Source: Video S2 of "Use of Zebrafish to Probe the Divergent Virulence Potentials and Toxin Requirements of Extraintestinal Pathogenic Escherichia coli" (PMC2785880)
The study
The authors inject different E. coli strains, both disease-causing isolates and laboratory strains, into 48 h post-fertilization zebrafish embryos, either into the pericardial cavity (the fluid-filled sac around the heart) or into the blood, and compare the infections.

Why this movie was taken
It documents the blood injection method. About 10,000 CFU of the K12 laboratory strain MG1655 are microinjected via the circulation valley, which lies ventral to the yolk sac. Embryos are dechorionated, briefly anaesthetized and embedded in 0.8% low-melt agarose for injection. The bacteria carry pGEN-GFP(LVA), which gives constitutive expression of a destabilized GFP (half-life about 40 min), so fluorescence reports viable or recently viable bacteria. Live videos were taken with a camera on a stereomicroscope. Single panel, shown in grey on a dark background; 165 frames. Frame interval, real duration and scale are not stated.

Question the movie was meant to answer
Where is the fluorescent signal during and after the injection, and does its distribution change over the movie?

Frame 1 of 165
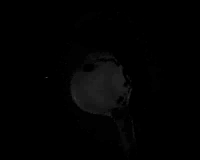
This is a zebrafish embryo two days after fertilization, living off its yolk while its heart already drives a closed circulation. At this age, blood returning from the body spreads over the yolk in the broad common cardinal veins, enters the heart at the front of the yolk, and is pumped through the gill-arch arteries to the head, trunk and tail. Bacteria placed in the circulation valley should therefore reach the heart first and then the whole body, where macrophages in contact with the blood can capture them. The experiment tests whether MG1655 injected here really enters that flow, and whether its GFP spreads or stays at the injection site.

The embryo appears not to be infected yet. The large yolk gives only a dim, even glow, probably autofluorescence plus stray light, and the faint column leading tailward from it is probably the yolk extension with the trunk alongside. The head is almost black, and no vessel or heart chamber stands out. The dark oval over the front of the yolk and the dark patches where the yolk meets the trunk are probably melanophores, which would hide GFP beneath them. The only bright point lies outside the embryo, facing the yolk, and is probably bacteria at the needle tip, although the needle itself is not visible. The yolk glow is the baseline for judging later signal.

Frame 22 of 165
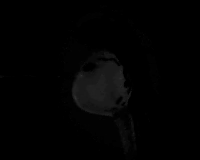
The needle has probably reached the embryo and is entering the tissue, but the blood does not yet visibly carry bacteria. The bright point advances to the yolk surface close to the dark pigment spot, dims on contact, and by now a fainter point lies just inside that margin. A faint streak outside the embryo, in line with it, supports the earlier reading of a needle tip loaded with MG1655. The dimming is more likely bacteria at the tip being wiped off or hidden as it pushes against the surface than a loss of GFP, because a protein with a 40-minute half-life should not fade in what is probably seconds.

The yolk margin near the contact gives way slightly, as expected for a soft yolk under thin skin. This entry site, at the front of the yolk, fits blood about to enter the heart. Yet the yolk, head and trunk show no spreading signal above baseline, so delivery has probably not begun, or is too small to detect.

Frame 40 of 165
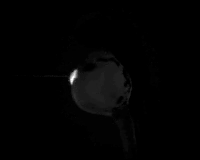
The embryo now receives its dose of MG1655. The faint tip signal goes slightly deeper beside the pigment spot, returns to the yolk margin and stays there. Then, within a single frame, an intense GFP patch appears at that spot, joined to a now visible line of signal along the needle. Bacteria could not make GFP this fast, so they must have arrived already fluorescent, pushed out by injection pressure.

The patch forms a narrow, sharp-edged crescent along the front of the yolk. This suggests that bacteria are filling a thin fluid space between skin and yolk, as expected for the circulation valley just upstream of the heart. The neighbouring pericardial cavity, or a leak held between skin and agarose, could look similar. Head, trunk and the rest of the yolk stay at baseline, so the blood has not yet visibly carried bacteria away. Spread from this patch would be the evidence that they entered the flow.

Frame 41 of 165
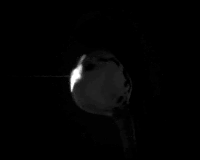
The injected MG1655 is still being driven along the space at the front of the yolk, and some now reaches toward the head. Within one frame the GFP patch lengthens both ways along the yolk margin and broadens over the yolk, while a narrow, fainter finger extends headward past the pigment spot. Growth and GFP synthesis are far too slow for this, so fluid must be carrying the bacteria.

Spread in both directions suggests that injection pressure dominates, since venous flow alone would carry bacteria mainly toward the heart. The finger has the shape expected of a confined channel. It may be the heart or its outflow toward the gill arches, which would mean the first bacteria are entering the circulation. Fluid forced into the pericardial cavity or under the skin could look similar, and no heartbeat is resolved. The trunk stays at baseline, so systemic spread is not yet shown.

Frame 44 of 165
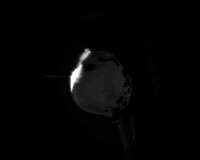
The bacteria now move mainly one way, toward the head, as expected if blood flow toward the heart is taking over from injection pressure. The GFP finger lengthens and brightens quickly at first, then nearly stops at a blunt, notched end, while the patch's far tip along the yolk stays put and its edge over the yolk draws back slightly. MG1655 is therefore probably draining from the patch into the finger. The needle's signal has broken into faint dots, so the main pulse has probably ended.

The finger widens beyond a narrow waist, which suggests a chamber with a narrow inlet, so the heart and its outflow is now a stronger reading than a diffuse leak under the skin. A constricted pericardial pocket remains possible, since no beating is resolved. The trunk shows only faint specks, too close to background to count as bacteria in circulation, and most of the dose is still near its entry site.

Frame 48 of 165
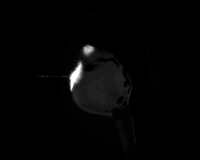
The heart has probably made its first visible beat with bacteria inside. The GFP finger holds its shape over two frames. Then, within one frame, the waist empties and the signal beyond it gathers into a compact, brighter clump, which next becomes a rounder, more even body slightly farther toward the head. A squeeze that starts near the patch and pushes the contents forward is what atrial contraction filling the ventricle would look like. Passive drift would not be expected to break the column so abruptly or leave the gap so clean.

This weakens the pericardial-pocket reading, since fluid around the heart should outline the chambers rather than be cut off and moved as one mass. A single bolus sliding along a channel remains possible until the cycle repeats. The patch stays intense, and its pointed end edges back toward the gap, perhaps as the inlet begins to refill. The trunk is still at baseline, so no output to the body is visible yet.

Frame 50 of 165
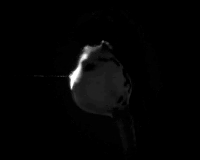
The ventricle now ejects MG1655 into the arteries while the atrium refills behind it. In the first frame of this interval the rounded chamber dims and sends out a narrow tail, while a bright knob pushes headward from the patch into the emptied gap. In the next frame the tail reaches a bright point and bends back toward the trunk as faint beads, the chamber fades further and the inlet rejoins it.

Opposite changes in two adjoining compartments are expected of atrium and ventricle, so a single bolus sliding along one channel, or a pericardial pocket, is now unlikely. The tail is probably the outflow tract and ventral aorta, and the bend a gill-arch artery carrying blood toward the dorsal aorta. The bacteria have thus probably entered the arterial circulation, though the trunk remains at baseline.

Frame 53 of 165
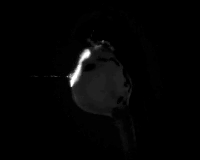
The heart has nearly finished emptying its ventricle while the atrium refills for the next beat. The knob beyond the waist swells and moves headward, mostly within one frame, then holds a blunt, rounded end. The dim chamber ahead of it fades almost to background, leaving a gap before the arteries. A filled atrium held back at a closed atrioventricular canal beside an emptied ventricle would look like this. This second filling into the same space strengthens the two-chamber reading, though a full repeat of the cycle is still needed.

The patch narrows and its side near the needle breaks into dim dots, so venous flow is probably drawing MG1655 into the atrium with little new injection.

The ejected bacteria now appear to divide between two routes: the beads bending toward the trunk persist, and a new faint branch with specks extends toward the head, probably another arch artery or a carotid branch. The trunk itself stays at baseline.

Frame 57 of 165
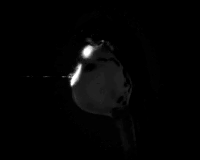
The heart repeats its filling stroke, which is the confirmation the two-chamber reading was waiting for. The atrium stays full at first. Its leading end then loses its blunt edge as faint signal reaches toward the outflow, suggesting that the atrioventricular canal has opened and MG1655 is entering the ventricle. Next the waist beside the patch pinches to a thread, and one frame later it is empty, leaving a round, bright ventricle. The squeeze begins at the venous end and moves headward, as expected if excitation starts at the heart's inlet and sweeps through the atrium.

The same separation occurred about ten frames ago, so a single sliding bolus no longer fits. If the movie plays near video rate, that is roughly 2–3 beats per second, plausible at this age.

The patch is narrower and tapers toward the empty inlet, so each beat probably draws on this reservoir. The arterial branches keep only faint, diffuse signal, and the trunk remains at baseline.

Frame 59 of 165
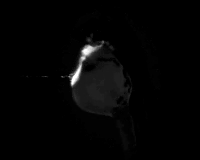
The ventricle ejects a second time while the atrium begins to refill, so filling and ejection have now both repeated and the heartbeat reading is secure. The ventricle first stays full and bulges slightly toward its outflow as the venous tip edges headward. One frame later it shrinks and dims, and a wedge of GFP tapers into the outflow tract as far as the bright point where the arteries bend. Ejection thus follows the atrial squeeze after a short pause, as expected from conduction delay at the atrioventricular canal.

Behind it, MG1655 crosses the emptied gap as a thin column ending in a small bead. This is probably the new inflow, although slight backflow from the ventricle could add to the bead, since zebrafish at this age lack mature valve leaflets. The column is slimmer than the knob seen at the previous ejection, perhaps because the shrinking patch supplies fewer bacteria.

The headward branch gains a second faint spot, but the trunk remains at baseline.

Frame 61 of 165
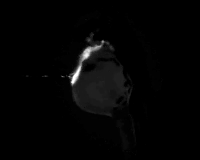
The ventricle finishes its second ejection while the atrium refills, so MG1655 now lies along the whole path from vein to arteries. The small bead at the inlet merges with the signal ahead of it within one frame. The brightest region then shifts back toward the inlet, while the ventricle shrinks to a dimmer, narrow band running into the outflow tract. Blood moves headward overall, so this backward shift probably reflects an emptying ventricle beside a filling atrium. No gap separates the chambers this time, so some backflow through the atrioventricular canal could contribute.

The atrial signal is dimmer and more mottled than at the previous filling, as expected if bacteria-free blood dilutes a shrinking supply. The patch supports this, becoming slimmer and shorter at its far end.

Ejection also feeds both arterial routes: the beads bending toward the trunk blend into a more continuous line, and the headward branch lengthens slightly. The trunk itself remains at baseline.

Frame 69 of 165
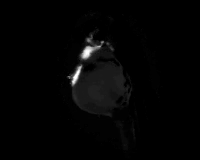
The heart completes a third filling stroke, now apparently without the needle, and the first bacteria appear in the trunk. The dotted line of MG1655 outside the embryo disappears early in the interval, leaving only a small cluster at the entry site. The needle has probably been withdrawn, with some bacteria stuck or leaked at the puncture. Continued pumping therefore does not depend on injection pressure.

A dim gap first separates the filled chamber from the outflow. Signal then bridges it and the chamber brightens, while the waist beside the patch thins and finally empties, about twelve frames after the last such separation. The bright mass hardly moves through this sequence, so atrium and ventricle probably overlap in this view, making their boundary less certain than I implied.

The headward arterial branch brightens, gains a visible link to the outflow region and extends as a thin, curved trace into the dark part of the head, suggesting more bacteria reaching head vessels. About three frames after the second ejection, a faint broken line also appears in the trunk, on the far side of the yolk extension's edge, where nothing could be seen before. It is probably the leading end of the ejected pulse entering the dorsal aorta, although it is still close to background. The patch still holds much of the dose.

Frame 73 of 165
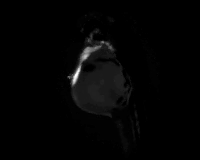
The ventricle ejects a third time and the atrium refills, now with the needle apparently gone, so the heartbeat and venous return alone are moving MG1655. The chamber first stays full and rounds up. A bead of bacteria then enters the empty inlet as the chamber dims, the bead becomes a continuous column from the patch, and finally the brightest part of the chamber shifts back toward the inlet while the ventricle narrows to a band leading into the outflow tract. The chamber is dimmer than at the earlier fillings and the patch has thinned, consistent with a reservoir being diluted and washed out.

The arterial beads bending toward the trunk merge into a brighter arc, and the headward branch becomes more diffuse, with its curved end clearer and new specks beyond it, so this beat probably feeds both routes.

The trunk shows the same beat arriving. One to two frames after the ejection begins, its faint line brightens and its leading end runs tailward beside the yolk extension. The line lies between the yolk extension and the much fainter outline of the back, where the dorsal aorta runs. Tailward movement timed to ejection is expected of an artery, and scattered light or a vein would not advance this way.

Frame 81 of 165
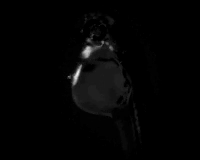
The heart completes a fourth filling stroke, about twelve frames after the third, so its rhythm is steady without the needle. The ventricle first finishes emptying: its band shrinks to a thin, beaded line of MG1655 in the outflow tract, leaving a compact, rounded atrium. The atrium then swells while still fed through the waist, signal bridges toward the outflow, and the waist clears within one frame, leaving a bright chamber with a wedge pointing into the outflow. The patch is slimmer and dimmer, so venous return is still draining it, though it remains a large store.

The headward branch now carries bacteria into the eye. Its curved trace leads to the middle of a round, dark disc, the pigmented eye, and within a few frames specks fill a smaller round area there, leaving a dark rim. This suits vessels behind the lens seen through the pupil, fed by the optic artery, which enters the zebrafish eye through the optic fissure (PMC5405983). Fainter signal around and beyond the eye also strengthens, so other head vessels are filling.

The trunk line advances tailward for a further one to two frames after the ejection, then holds a beaded pattern until the next beat. This stop-and-go advance supports an artery, probably the dorsal aorta, and shows that the ejected bacteria reach the trunk.

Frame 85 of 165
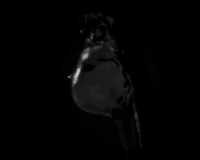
The ventricle ejects a fourth time while the atrium refills, about twelve frames after the third ejection, so the rhythm is holding. The full chamber first shifts slightly headward. Within one frame it dims to a wedge pointing into the outflow tract, as a bead of MG1655 crosses the empty inlet and links it to the patch. The wedge then shrinks to faint beads, leaving the refilling atrium as the brightest part of the heart. It is dimmer than at earlier fillings, and the patch is again weaker, consistent with washout.

The arterial arc toward the trunk also fades into diffuse signal, probably because its bacteria are carried downstream and the ejected blood is now more dilute. The trunk supports this: as the arc empties, the line beside the yolk extension brightens, becomes more continuous and pushes farther tailward, starting within a frame of the ejection. A second tailward step tied to a beat makes the dorsal aorta the best reading and scattered light very unlikely, though single bacteria cannot be followed. Signal within the eye also increases slightly.

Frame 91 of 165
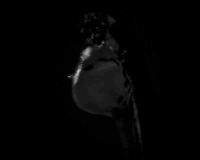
The circulation is probably completing its first loop, with MG1655 returning to the heart through a common cardinal vein. Beads appear along the margin behind the head, and a fork becomes visible where this margin meets the yolk. A broad band across the yolk between the fork and the heart, barely above the yolk glow at first, brightens along most of its length within about three frames, then extends faintly closer to the heart. This is expected where cardinal veins join and spread blood over the yolk. About three beats after the first visible ejection, the loop is probably a short one through the head. Bacteria are not resolved within the band, so some scattered light remains possible.

Meanwhile the heart relaxes and refills. The outflow signal shrinks to discrete beads, leaving a compact chamber; a thread from the patch then reaches it, and it lengthens headward as atrial blood probably starts entering the ventricle. The patch narrows further.

The pulse from the last ejection travels on down the trunk: over the first two frames the line brightens and its thin far end approaches the limit of view, and then it holds. Signal in the eye breaks into scattered specks, as if bacteria are dispersing through its vessels.

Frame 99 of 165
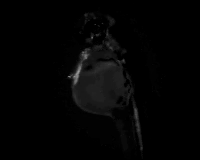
The heart completes a fifth beat, filling and ejecting again about twelve to thirteen frames after the fourth. The waist beside the patch thins and empties, leaving a compact, full ventricle. The ventricle then sends a continuous line of MG1655 into the outflow tract and arterial bend as a bead enters the cleared inlet. The bead enlarges and joins the chamber signal, while the arterial line breaks into diffuse specks.

The refilling atrium is now dim and grainy, with separate specks instead of one solid mass, and the patch is slimmer. Incoming blood therefore carries fewer bacteria, as expected while the reservoir washes out, although some remain at the entry site.

Beyond the heart, the trunk line takes another step: it brightens from its head end tailward over the three frames after ejection and becomes nearly continuous, as expected if each beat pushes bacteria down the dorsal aorta. The broad band over the yolk also persists and reaches closer to the heart, with a brighter spot at the fork. This strengthens the venous-return reading, though no bacteria can be followed through the band.

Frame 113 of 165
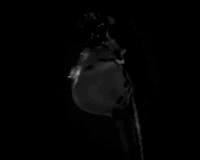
The heart completes a sixth beat while more MG1655 returns by the veins and some now probably leaks from the puncture. The waist thins and clears, leaving a compact ventricle, which then dims as a faint bead and thread cross the emptied inlet. The refilled chamber is the dimmest so far, consistent with continued washout.

The fork behind the head brightens steadily into a solid curved mass, and the band from it over the yolk strengthens. Persistence across a whole beat supports recirculation through the cardinal veins, although bacteria lingering at this junction could contribute. The trunk streak also reaches farther tailward, while signal around the eye becomes sparser as the early concentrated pulse probably disperses.

Beside the patch, a diffuse cloud spreads outward to the cluster at the entry site and grows after the ventricle fills. With the needle apparently gone, blood or injected fluid is probably escaping through the wound and being held by agarose; a pocket beneath the skin could look similar. Some of the patch's loss may therefore be leakage, not only venous drainage.

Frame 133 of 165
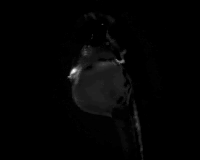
The puncture is now probably collecting MG1655 from the blood as well as holding what was left there, while the heart pumps increasingly dilute blood. Beside the patch, the diffuse cloud condenses steadily into a compact oval, the brightest GFP in the embryo. The original strip hardly dims meanwhile, so the total signal around the puncture rises by about a third. Division and GFP synthesis are too slow for this, and shifting the same bacteria sideways should not raise the total. Returning blood is therefore probably bringing bacteria that escape or stick at the wound. Bacteria moving nearer the surface would also look brighter, so the gain may be overestimated. The steady build-up supports leakage, although agarose outside the skin, a subcutaneous pocket and an early clot cannot be told apart.

The heart still beats at about the same interval: a compact chamber empties toward the outflow, refills, and is compact again some twelve to thirteen frames later. Its contents are now separate specks, with no solid column from the patch.

The band over the yolk brightens and sharpens near the fork, supporting venous return. Signal around the eye thins to a few points, while the trunk line persists and still shifts tailward after each beat, so bacteria remain distributed after the first concentrated pulse has passed.

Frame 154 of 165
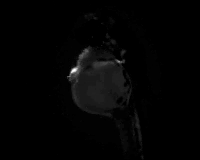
The heart keeps beating, but the blood filling it now carries more MG1655 again, reversing the earlier dilution. The compact ventricle gives way to a filling column of specks, the signal narrows and separates from the inlet about thirteen frames later, and the next filling forms a broader, nearly continuous column that is brighter than the previous one. The period is about the same as before.

Two sources could supply this load. The brighter part of the band over the yolk shifts from near the fork toward the heart across the interval, as expected of blood carrying bacteria along the common cardinal vein. This is the clearest sign so far of movement in the band. The strip beside the puncture also breaks up and dims where it faces the heart, so some trapped bacteria may be re-entering. The bright oval at the wound persists, so much of the dose is still held there.

The fork thins, the streak behind the head breaks into patches, and the trunk line loses nearly half its signal while its tailward pulses continue, probably as the early concentrated pulse disperses. Loss through killing would probably be slower, and macrophage capture is not resolved.

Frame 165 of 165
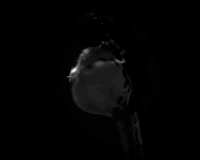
The heart completes another beat and again sends MG1655 into the arteries, so pumping continues to the end of the movie. The inlet clears within two or three frames, leaving a compact, bright ventricle. A thread then crosses the gap, specks refill the atrium, and a thin beaded line extends from the outflow into the arterial bend. The line is clearer than in recent beats, consistent with the recovered bacterial load.

The band over the yolk thins near the fork and gathers into a brighter mass closer to the heart. This continues the earlier shift along the band and supports return through the common cardinal vein, although the mass does not visibly reach the heart.

The GFP has thus gone from one injected patch to heart, arteries, head, a trunk artery and returning veins. About a third of the remaining signal still lies around the puncture, and a faint trunk line persists, so delivery was systemic but incomplete. These rapid changes report transport; the movie shows neither bacterial growth nor clearance by macrophages.

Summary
The embryo's heart turns a local injection into a body-wide one. Blood returning over the yolk enters the atrium, passes to the ventricle, and is pumped through the gill-arch arteries to the head and trunk. MG1655, already fluorescent, arrives within one frame (frame 40) as a patch at the front of the yolk, and injection pressure first spreads it both ways (frame 41). The heart then takes over. Atrial contraction pinches off a bolus (frame 47), the ventricle ejects it (frames 49–50), and the atrium empties ten times in all, at intervals of 10–14 frames, continuing after the needle has apparently gone (by frame 64). Bacteria reach the arteries by frame 50, the head branch by frames 51–53, and a trunk artery, probably the dorsal aorta, from frame 62. There the signal steps tailward after successive ejections, nearing the limit of view by frame 87. Bacteria enter the eye by frames 74–81 and probably return through the common cardinal vein from about frames 80–91. A bright oval forms at the puncture (frames 113–133) and persists. Real times are unknown because the frame interval is not stated.

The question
The movie answers this clearly for the heart, arteries, head and visible trunk. Before delivery, bright signal is confined to the needle tip (frames 1–39). It then fills one patch at the injection site (frame 40), enters the heart (frames 41–48), and reaches the arterial bend, head branch and trunk (frames 50–75). By frame 91 it lies in and around the eye, along the trunk and in a band over the yolk. The trunk's share of the detectable signal rises from about 1% to 18% by frame 100, then halves by the end. By frame 165 the head signal is sparse, about a third of the signal surrounds the puncture, and the heart, venous band and a faint trunk line remain labelled. These shares are approximate, because the early patch saturates and pigment hides some signal. Distribution therefore changes strongly, through transport. Venous return from the trunk, bacterial survival and clearance are not resolved.

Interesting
1. The puncture probably collects bacteria as well as retaining them. Signal around it rises by about a third between frames 113 and 133, while the original strip barely dims, so returning blood probably adds to the oval. It could be leakage held by agarose, a pocket under the skin, or a clot, and the circulating dose may be below the injected one. I am fairly sure of retention, less sure of net gain, since bacteria nearer the surface look brighter, and unsure of the cause. Confocal imaging with labelled vessels and thrombocytes, plus plating the wound region and the remaining embryo separately, would test this.

2. The heartbeat does not slow progressively. The first interval between atrial emptyings is 10 frames, and the rest average about 12.5 with no trend. The early short interval falls while the needle is still in place, so the added volume may have filled or stretched the heart and quickened it briefly. Confidence is low, because this is one interval in one embryo. Timed high-speed recordings of embryos given buffer, killed or live bacteria would test it.

3. Bacteria probably return through the anterior veins within a few beats, and signal lingers at the fork behind the head. From about frames 130–150, the brighter part of the yolk band moves from the fork toward the heart, shortly before the heart's bacterial load recovers. A short head loop may recirculate bacteria early, or they may be held at the junction. I am fairly sure of return, unsure of retention. Tracking bacteria and inert beads in embryos with labelled endothelium and macrophages would separate flow from adhesion or capture.

